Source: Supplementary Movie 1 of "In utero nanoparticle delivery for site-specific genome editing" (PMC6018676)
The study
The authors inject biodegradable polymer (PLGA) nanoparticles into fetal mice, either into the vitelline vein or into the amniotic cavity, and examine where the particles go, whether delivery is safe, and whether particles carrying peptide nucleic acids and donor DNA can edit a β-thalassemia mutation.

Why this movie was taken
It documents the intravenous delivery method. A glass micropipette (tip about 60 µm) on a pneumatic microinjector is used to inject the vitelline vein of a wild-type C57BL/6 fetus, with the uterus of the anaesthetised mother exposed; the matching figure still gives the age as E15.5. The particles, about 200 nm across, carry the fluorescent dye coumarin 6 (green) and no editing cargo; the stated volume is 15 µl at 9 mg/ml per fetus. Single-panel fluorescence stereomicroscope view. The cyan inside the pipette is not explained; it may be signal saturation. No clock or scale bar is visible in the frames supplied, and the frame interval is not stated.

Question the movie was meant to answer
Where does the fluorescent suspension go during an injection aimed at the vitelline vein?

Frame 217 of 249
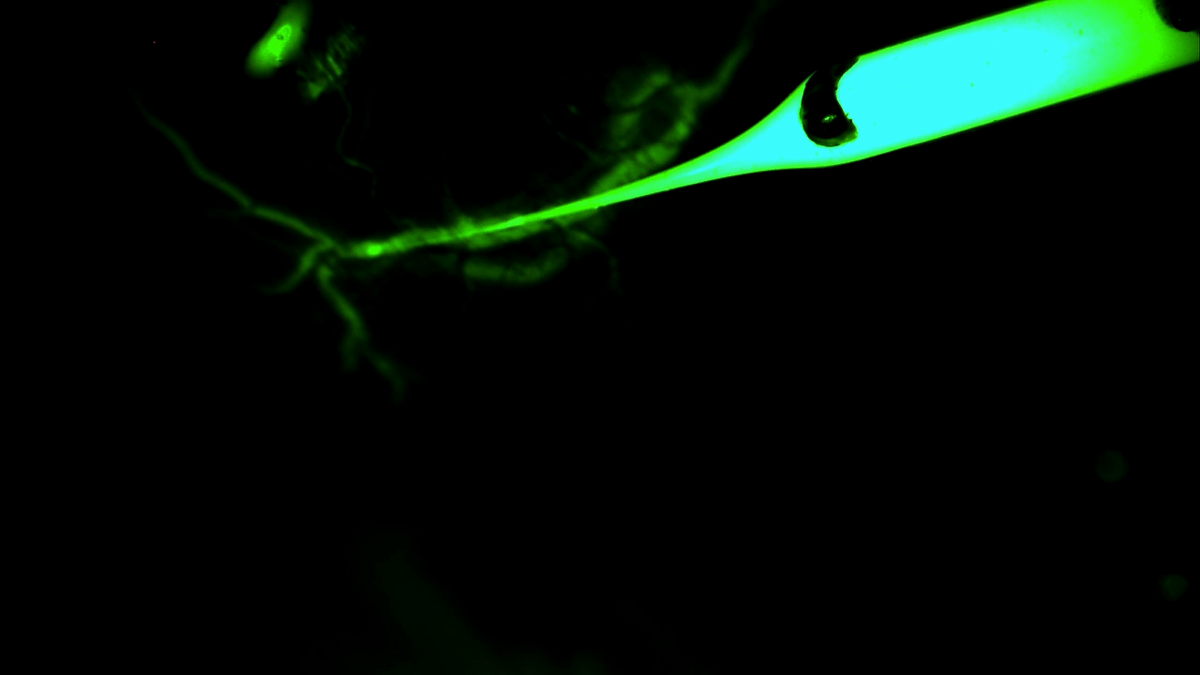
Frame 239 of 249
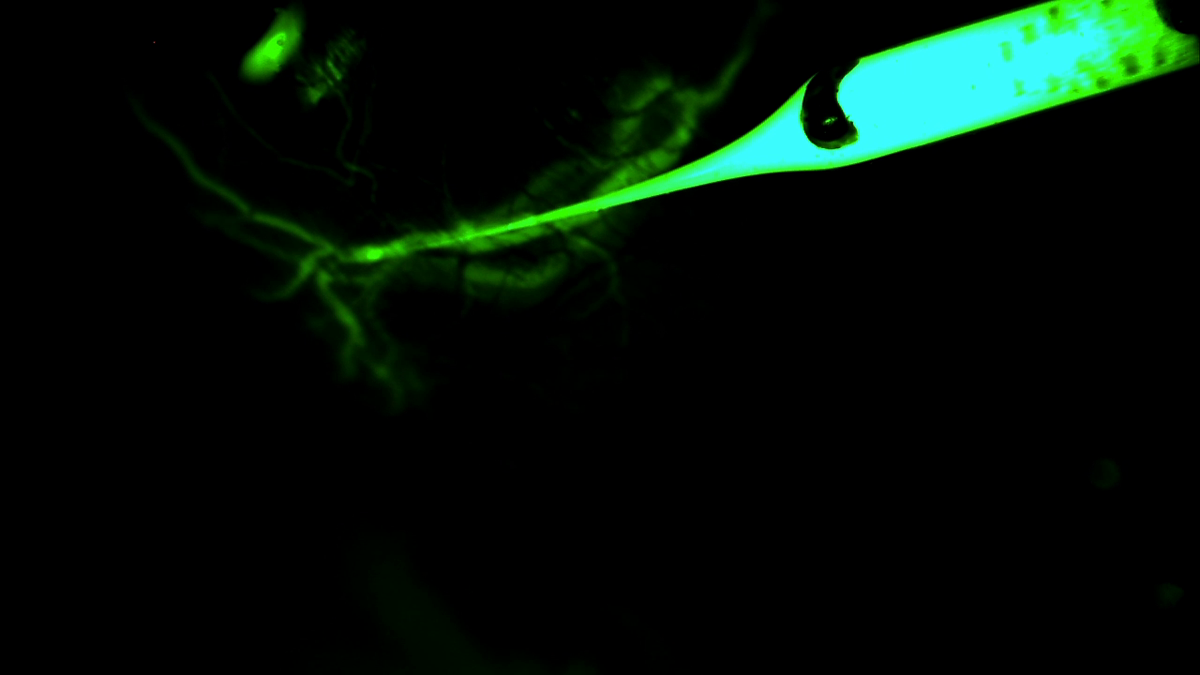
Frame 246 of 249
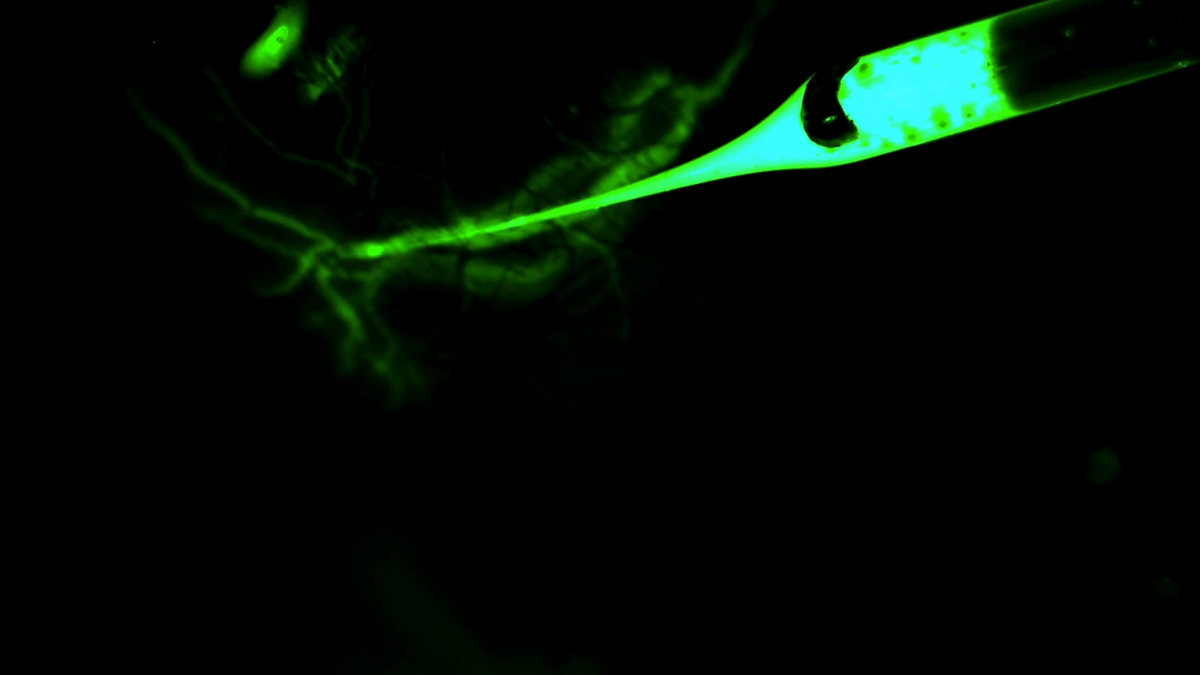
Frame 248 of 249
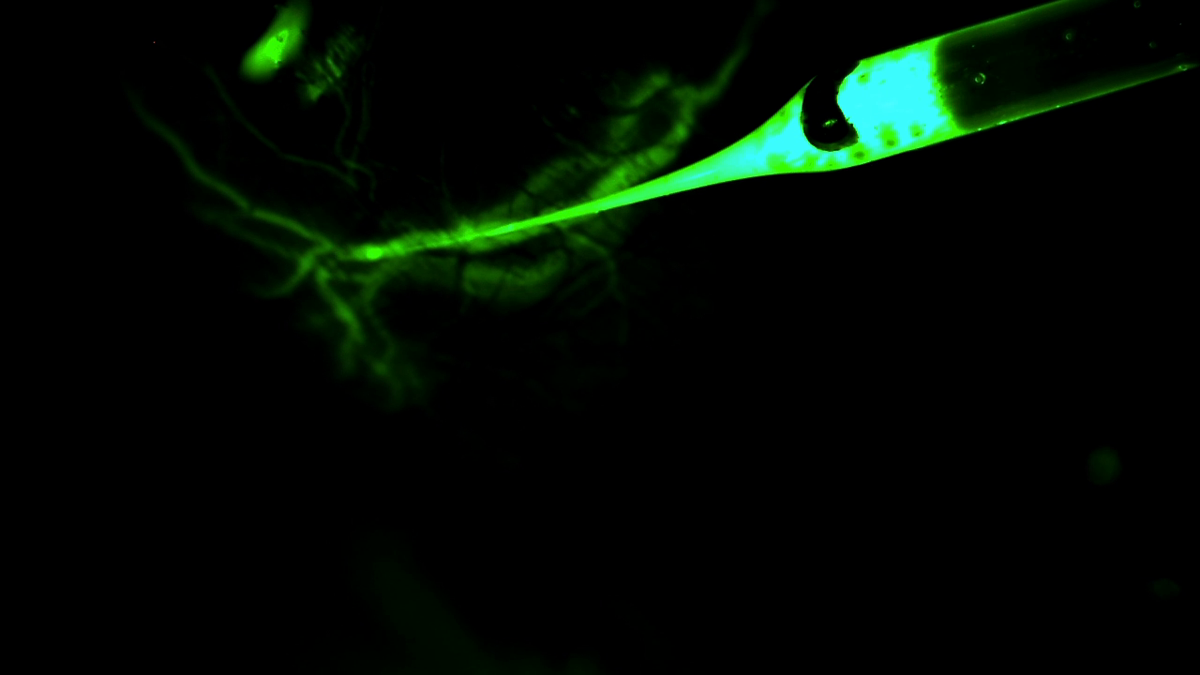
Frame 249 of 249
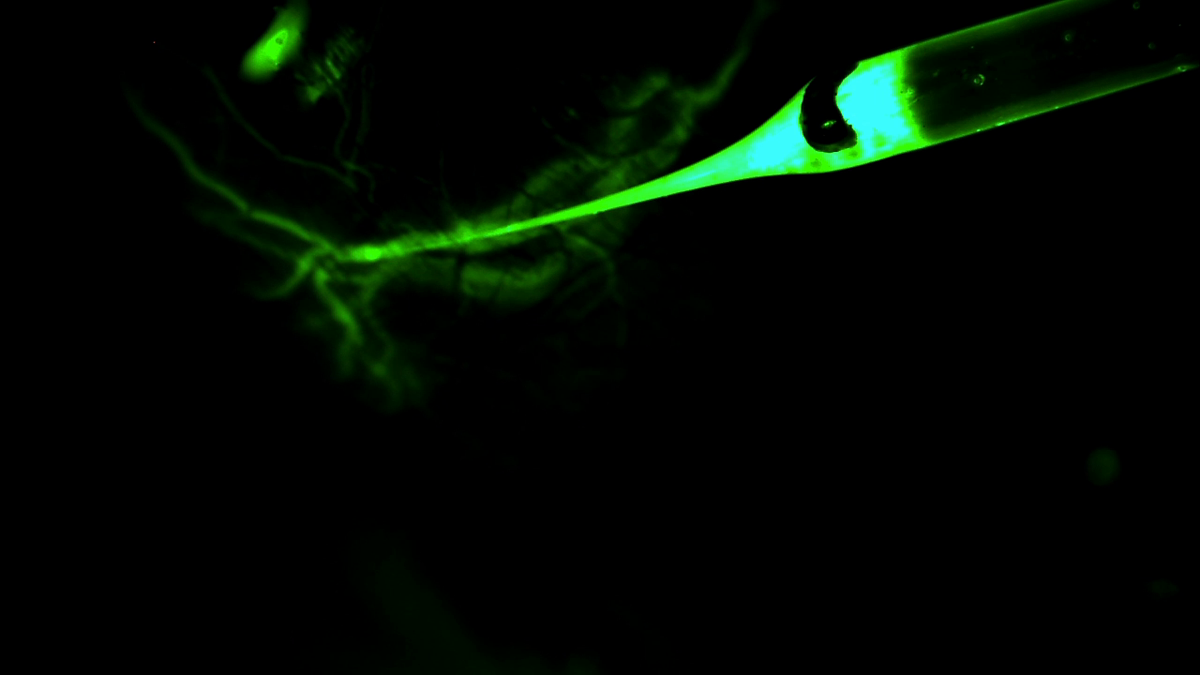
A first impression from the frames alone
The barrel loses far more suspension than the visible vessels gain. Seen: the rear meniscus sweeps forward along the wide barrel over a few frames while the tree and mesh brighten only modestly and no large pool appears at the tip. Inference: most of the bolus leaves the visible segment, probably in flowing blood toward the fetus. Filling below the focal plane, a diffuse leak, signal saturation or gas compression in the column could account for part of it.

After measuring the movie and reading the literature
Needle empties faster than visible vessels fill
In one movie of one injected mouse fetus, the needle loses more fluid over its last ten frames than the lit surface vessels clearly gain under most measuring choices, but where the missing fluid goes is not seen.

The key tests of destination cannot be run here: no fetal organ is identifiable, no fluid was sampled, and the movie stops mid-injection. The one direction test I could run did not support the fetal reading. In the first burst, label spreads from the shaft to the fork by frame 105, into left and lower branches by 107 and to their far ends from 108, while also spreading to the upper right. That is outward filling of narrowing branches in both directions, possibly backward into tributaries. It does not show flow in the final sweep.

What is seen, in one injection of one fetus: the rear meniscus moves steadily at 27 px per frame from frame 240 to 249. Texture ahead of it already moves at about that speed from frame 233, so 240 is only about when the meniscus enters the view.

Does the barrel lose more than the vessels gain? Usually, but the size is uncertain. Across 24 combinations of brightness threshold, vessel model and needle wall, loss exceeds gain in 21 and is at least twice the gain in 17; the range is 0.6 to 9.1. Faint haze counted as full-depth vessel erases the gap if the wall is thick. With the shaft masked, lit area rises 13% and signal 10%. Yet the gain per frame is fastest during the sweep, and one branch-side region rises fourfold from frame 232 to 249. 'Modest' is only partly right.

No compact pool forms at the tip, unlike the amniotic injection in Movie 3. But late haze and bands crossed by dark vessels resemble that movie and Supp Fig 4a, the summed signals are similar, and most background is clipped to zero. A diffuse leak could be missed.

The source paper supplies the likely destination, in other fetuses at 3 h: whole-fetus glow and particles in organs (Supp Fig 2), strongest liver signal (Fig. 1d) and no evident particles in maternal liver (Supp Fig 3). It cites the portal connection. PMC10245746 states the same drainage with first-pass liver uptake, and PMC13142468 reports high liver uptake of dextran at E15.5.

I judge circulation to the fetus the leading account at about 55%, with vessel filling next at 25% and leakage at 15%. The cause is untested. The only addition is a rough dose comparison in one movie; the biology is already known.

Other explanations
1. Filling of visible and deeper yolk-sac vessels, including backward filling of tributaries (about 25% as main sink): supported by outward fill order, rising gain rate and mesh. Against: higher thresholds give too little added volume. If the injected vessel were an artery, outward filling would be normal flow; vessel identity comes from the authors.
2. Leak into yolk-sac/amniotic space or back along the shaft (about 15% as main sink; some minor leak about 40%): late haze and dark-vessel silhouettes resemble Movie 3 and Supp Fig 4a; black clipping could hide a thin leak. Against: branching tree and no compact pool. Movie 3 is only a loose control: bright area above 100 is 8-9k px versus 3.4k, but over unequal regions, and summed signal is similar (up to about 2500k in Movie 3; about 2440k for Movie 1 shaft-masked), so total brightness does not separate the two routes.
3. Measurement limits (wall thickness, threshold) create the imbalance (about 5%): 3 of 24 settings erase it.
4. Saturation: not the cause of the geometric result; only 24-34 lit pixels outside the shaft reach 250.
5. Gas compression: unlikely, since advected texture and meniscus move together; the shoulder bubble could not be measured.

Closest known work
PMC10245746 (passages opened) is nearest in mechanism: vitelline vein drains directly to the hepatic portal circulation with first-pass liver effect; success judged by injectate clearing blood from the vein. PMC6018676 (opened, source): fetal destination at 3 h after the same injection. PMC13142468 (passages opened): dextran into the vitelline vein at E15.5 gives high liver uptake; injected in the direction of flow. Same: expected fetal wash-through. Left as new: only a rough barrel-versus-vessel comparison in one movie, with no new biology.

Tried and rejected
Brightness calibration from the shaft: clipped and overlying labelled vessel. Area of the dark body at the shoulder: segmentation merged with background. Delivery rate before frame 239: meniscus off screen. Earlier claim of a 3-10 fold imbalance: withdrawn after the 24-setting grid. Earlier use of Movie 3 as a clean leak control: weakened, unequal regions and similar summed signal. Fill order as evidence for flow to the fetus: did not support it. Leak versus capillary blush: not separable.

